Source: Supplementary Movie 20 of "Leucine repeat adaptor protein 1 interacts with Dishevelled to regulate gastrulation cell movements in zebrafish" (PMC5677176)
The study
The authors made zebrafish lacking both maternal and zygotic lurap1 (MZlurap1), a gene encoding an adaptor protein, and test what it does in cell polarity and cell movements during gastrulation.

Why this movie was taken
It belongs to a set of three live recordings of centrioles (the microtubule organising centre) in notochord cells at 90% epiboly: wild type, MZlurap1 and embryos overexpressing constitutively active JNK. File order points to the MZlurap1 one; no label confirms this. Centrin4-GFP marks the centriole (green). Histone2B-RFP marks the nucleus and membrane RFP the cell outline, both in red. By the methods, labelled donor cells were transplanted into unlabelled hosts. The blue mark, a line by the last frame, appears to be the drawn centriole track; the text does not explain it. Single panel, 30 frames. Methods give frames every 15 or 30 s for 15 or 30 min, without saying which applies here. No clock or scale bar; orientation not stated for this movie.

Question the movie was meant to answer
Where is the centriole relative to the nucleus in a notochord cell of this genotype, and how does its position behave over time?

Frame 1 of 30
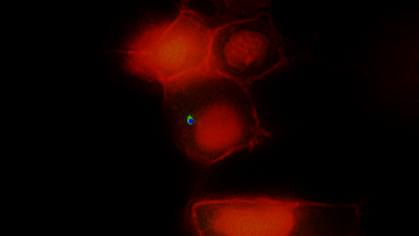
These are notochord precursor cells late in gastrulation, labelled donor cells among unlabelled hosts, so the dark spaces around them are probably filled with host tissue. In zebrafish generally, such cells elongate mediolaterally and wedge between their neighbours, narrowing the axis and lengthening it. Wnt/planar cell polarity signalling orients this behaviour, and other work shows that it also biases the microtubule organising centre toward a particular side of the cell. The centriole therefore serves as an internal polarity readout, since the microtubules it anchors help position organelles and direct transport. The experiment asks whether that position is held or wanders when, as file order suggests, the adaptor Lurap1 is missing.

The tracked cell appears to be in interphase, with one smooth, rounded Histone2B-labelled nucleus. Its Centrin4 signal is a single compact spot just off the nuclear edge, as expected for a centrosome kept near the nucleus, with the centriole pair probably unresolved. The spot lies on the side of the nucleus roughly opposite a corner where the membrane extends small protrusions. This cell is polygonal and only modestly elongated, whereas a neighbour across the gap is much longer. One frame cannot show whether the centriole's position is stable, and without embryo axes its side cannot be called anterior or posterior.

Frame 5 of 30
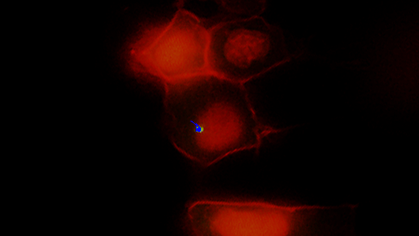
The centriole moves relative to the nucleus, but so far it stays on the same side of it. The Centrin4 spot starts in the cytoplasm just off the nuclear edge, jumps inward to overlap that edge, partly backs out, then slides along the margin. Most of the net displacement comes in the first step. The nucleus barely shifts, so cell drift does not explain this. Motor pulling on centrosomal microtubules, working against a tether to the nuclear envelope, would probably produce such back-and-forth motion. The overlap need not mean contact, since the centriole could lie above or below the nucleus.

Meanwhile, the corner opposite the centriole extends a longer, fine process, probably an actin-based filopodium, from what were short stubs. The cell can therefore still protrude there while its centriole lies on the far side. Over one to two minutes, depending on the frame interval, this could be ordinary jitter, so it does not yet show lost polarity.

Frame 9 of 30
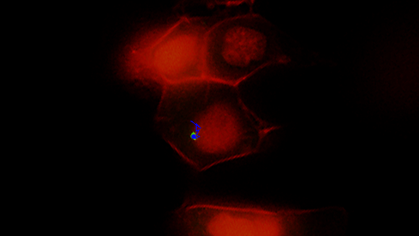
The centriole keeps wandering along one flank of the nucleus without crossing to another side. The Centrin4 spot slides further along the nuclear margin, away from the two attached neighbours. It slides mostly in the first step, then makes smaller moves in and out that leave it just off the edge. The nucleus drifts only slightly, so most of this is real centriole motion. A centrosome on a loose nuclear tether, with microtubule pulling forces that are not balanced in any one direction, would probably behave this way. The wild-type movie is needed to judge whether this much movement is abnormal.

On the far side, the fine process shortens, while the membrane at its base changes from a ragged edge into a pointed, wedge-shaped corner. The filopodium has probably partly retracted as cortical actin and tension remodel the corner, though its tip may also have left the focal plane. The protrusion changed while the centriole stayed opposite it, so nothing here suggests that the centriole follows protrusive activity.

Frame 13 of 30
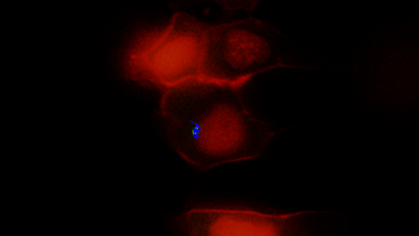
The centriole reverses direction and retraces part of its path, which looks more like wandering within a limited zone than steady migration around the nucleus. The Centrin4 spot hovers near its previous position for two frames, then moves back toward the attached neighbours, mostly in one step, still beside the same nuclear flank. The nucleus drifts slightly the other way, so its motion cannot account for the reversal. Probably the balance of microtubule pulling forces shifts while a nuclear link limits the excursion. The overlaid track partly hides the spot, so its apparent fragmentation is not evidence of centriole separation.

On the far side, the process shrinks to a small knob, then a fine filopodium extends again as the corner moves outward. Protrusion there thus recurs without the centriole changing sides. Membrane signal thickens at the vertex shared with a neighbour, perhaps because membranes overlap or the contact tilts; other edges fade, so some focal shift is likely.

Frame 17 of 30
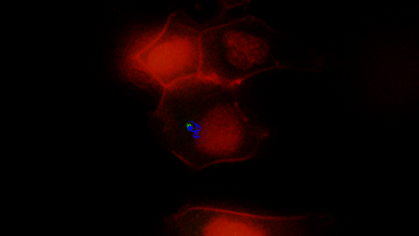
The centriole moves away from the nucleus, into the cytoplasm on the same side, instead of continuing along the nuclear margin. It barely moves at first, takes one clear outward step, backs in a little, then shifts outward again while moving at least as far toward the attached neighbours. The nucleus makes no lasting outward shift and drifts slightly the other way, away from those neighbours, so the gap between them really widens, to about a quarter of a nuclear diameter. Any nuclear tether therefore has slack, and microtubules reaching the near cortex are probably pulling harder for the moment.

On the far side, the renewed filopodium is lost within one frame and the corner draws back to a short knob. The cell's flank on the centriole side meanwhile splays outward, with a faint, ragged edge that could be a broad protrusion. Centriole and membrane thus shift toward the same side, but a changing focal plane, suggested by sharper neighbour contacts, and one episode cannot establish a link.

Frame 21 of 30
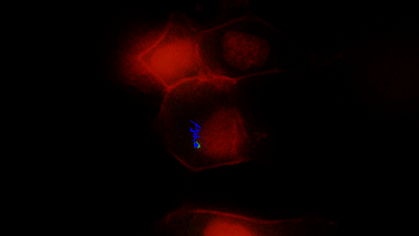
The centriole reverses again, returning toward the nucleus and sliding along the same flank, away from the attached neighbours, until it passes the far end of its earlier range. The Centrin4 spot covers most of this distance in two quick steps, pauses for a frame, then makes a smaller step that leaves it just off the nuclear margin. The nucleus shifts far less, so drift cannot explain the slide. The outward excursion was therefore brief, which fits a slack nuclear link under fluctuating microtubule forces. The limited zone noted earlier is wider along the flank than it seemed, yet the centriole still has not changed sides.

The centriole-side flank stays bulged and faint while the centriole leaves it, which weakens the suggested link between them. On the far side, the corner's edges fade, leaving isolated membrane spots near its old tip and a membrane line close against the nucleus. The corner may be retracting and leaving remnants, but a focal shift could look the same.

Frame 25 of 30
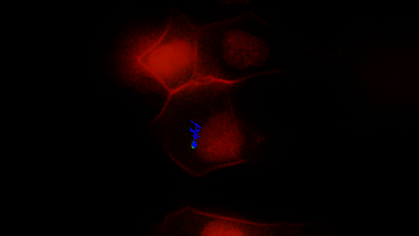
The centriole makes only a short out-and-back excursion and ends little displaced in the cell, while the nucleus moves past it. The Centrin4 spot barely moves at first, steps slightly outward and toward the attached neighbours, edges further toward them, then returns by about a tenth of a nuclear diameter. The nucleus meanwhile drifts away from those neighbours by a similar amount, as does the cell's far corner beyond it, so the cell body is probably moving as a whole. Relative to the nucleus, the centriole therefore slips back along the flank to near its middle, then regains about half of that distance, still on the same side. The centrosome need not be carried rigidly with the nucleus, which fits a loose link between them.

The contact with the neighbours changes more: its smooth arc becomes kinked, and the shared vertex sharpens and shifts into the tracked cell's side, probably through changing junctional tension. The centriole does not follow this shift. Across the cell, the membrane line against the nucleus fades and the spots at the old corner shrink, consistent with retraction, a change of focus or general fading of the label.

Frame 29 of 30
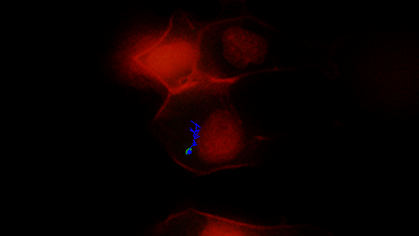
The centriole moves away from both the nucleus and the attached neighbours to the farthest point of its track so far. The Centrin4 spot hardly moves at first, drifts slightly outward, takes one clear step that leaves it about a third of a nuclear diameter off the nuclear edge, then edges back. The nucleus shifts only a little, so the gap between them really widens. The earlier slip toward the middle of the flank was therefore temporary, and the centrosome is probably being pulled by a changing balance of microtubule forces on a slack nuclear link. It has ranged widely along one nuclear flank without changing sides, so its position is variable but not random around the nucleus. Without the wild-type movie, that cannot be assigned to loss of Lurap1.

On the far side, the remnant at the old corner brightens into a short, pointed process. The whole field, background included, brightens in the same frame, so part of this is image brightness rather than growth, and the fading there earlier was weak evidence of retraction. The remnant gains more than its surroundings, so it probably also extended or came into focus. At the neighbour contact, the membrane separates into strands and a small ring, perhaps folds or small protrusions between the cells.

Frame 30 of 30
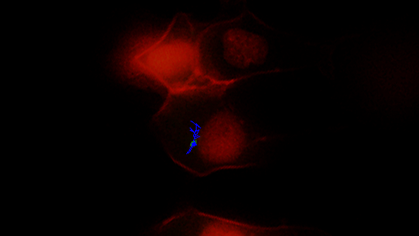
The centriole springs back from the farthest point of its track, returning toward the nucleus and the attached neighbours in a single frame. The Centrin4 spot lands beside the middle of the nuclear flank, while the nucleus edges slightly the other way, so nuclear drift did not bring them together. The outward excursion was thus brief, like the earlier one, which fits fluctuating microtubule forces with a slack nuclear link probably limiting how far the centriole strays.

Over the whole movie, the centriole repeatedly reverses along one side of the nucleus, opposite the protrusive corner, without settling or crossing over. In this cell, the side is kept but the exact position is not. Whether that reflects loss of Lurap1 needs the wild-type movie, more cells and known embryo axes.

At the neighbour contact, the small ring is gone and the membrane strands now border a darker wedge, so the membranes there are probably still rearranging, or the focus has shifted.

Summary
Notochord precursors normally elongate and intercalate mediolaterally. Wnt/planar cell polarity signalling orients this and, in zebrafish gastrulae, biases centrioles toward the posterior of the cell (PMC4820615). Lurap1 acts in this pathway with Dishevelled (PMC8699034). Thirty frames at 30 s would match the 15 min protocol, making frame 30 about 14.5 min (7.25 min at 15 s).

The tracked interphase cell keeps its centriole on one nuclear flank, opposite a protrusive corner. The centriole jumps against the nuclear margin (frames 1–5, 0–2 min), slides along it (frame 9, 4 min), reverses (frame 13, 6 min) and moves outward (frame 17, 8 min). It then returns past its earlier range (frame 21, 10 min), slips back as the nucleus moves past it (frames 22–25, 12 min), reaches its farthest point (frames 28–29, 14 min) and springs back (frame 30). Fluctuating microtubule forces on a slack nuclear link would probably do this.

The nucleus drifts slowly with the cell body in the direction of the track's later extension, so about half of the net start-to-end displacement is shared drift; the rapid reversals are not. The corner meanwhile extends and retracts filopodia, partly obscured by focus and brightness changes.

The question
The movie answers this partly. In this cell the centriole lies beside the nucleus, mostly just off its edge, and never changes sides (frames 1, 9, 17, 25, 30). Its exact position is unstable: the drawn track is about four-fifths of a nuclear diameter long, but relative to the nucleus the centriole ranges over about half a diameter along the flank, or some 40° around the nuclear centre. Frames 13, 17, 21, 29 and 30 show the reversals best. It is therefore neither fixed nor free to circle the nucleus.

Mobility alone does not mark this cell as abnormal. In the companion movie that file order marks as wild type, the tracked centriole also wanders, over some 55° and with similar steps (about 0.08 nuclear diameter per frame, against 0.07 here), although its Centrin4 signal is faint. This is one cell each, with unconfirmed genotypes and possibly different frame intervals. The movie cannot say whether the side is anterior, posterior, medial or lateral. A polarity defect could lie in that side rather than in mobility, and testing it needs embryo axes and many cells. Depth is also unresolved.

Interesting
First, the long track exaggerates motion along the nuclear flank. Once nuclear drift is removed, steps along the flank and toward or away from the nucleus are about equal. What changes is distance: the centriole overlaps the nuclear edge early (frames 2–5) and sits mostly 0.1–0.3 diameter off it later (frames 15–30). The nuclear link may be loosening, or the centriole may have moved in depth. I am moderately sure of the pattern in this cell, not of the cause. Three-dimensional tracking relative to the nucleus, with microtubules labelled and dynein or the nuclear link perturbed, would test it.

Second, filopodia recur at the corner opposite the centriole (frames 5, 13, 29), so protrusion may keep a preferred side while centriole position fluctuates. Confidence is moderate, because focus and brightness vary. Simultaneous actin and centriole imaging in z-stacks could measure their coupling.

Third, the contact with the two attached neighbours appears to shorten by about a fifth as its ends draw together (frames 1, 9, 25), and its membranes become kinked and layered. This could be junction shrinkage before neighbour exchange, but confidence is low because a tilting contact could look similar. Longer volumetric imaging with a myosin reporter, plus laser ablation of the contact, would test this.

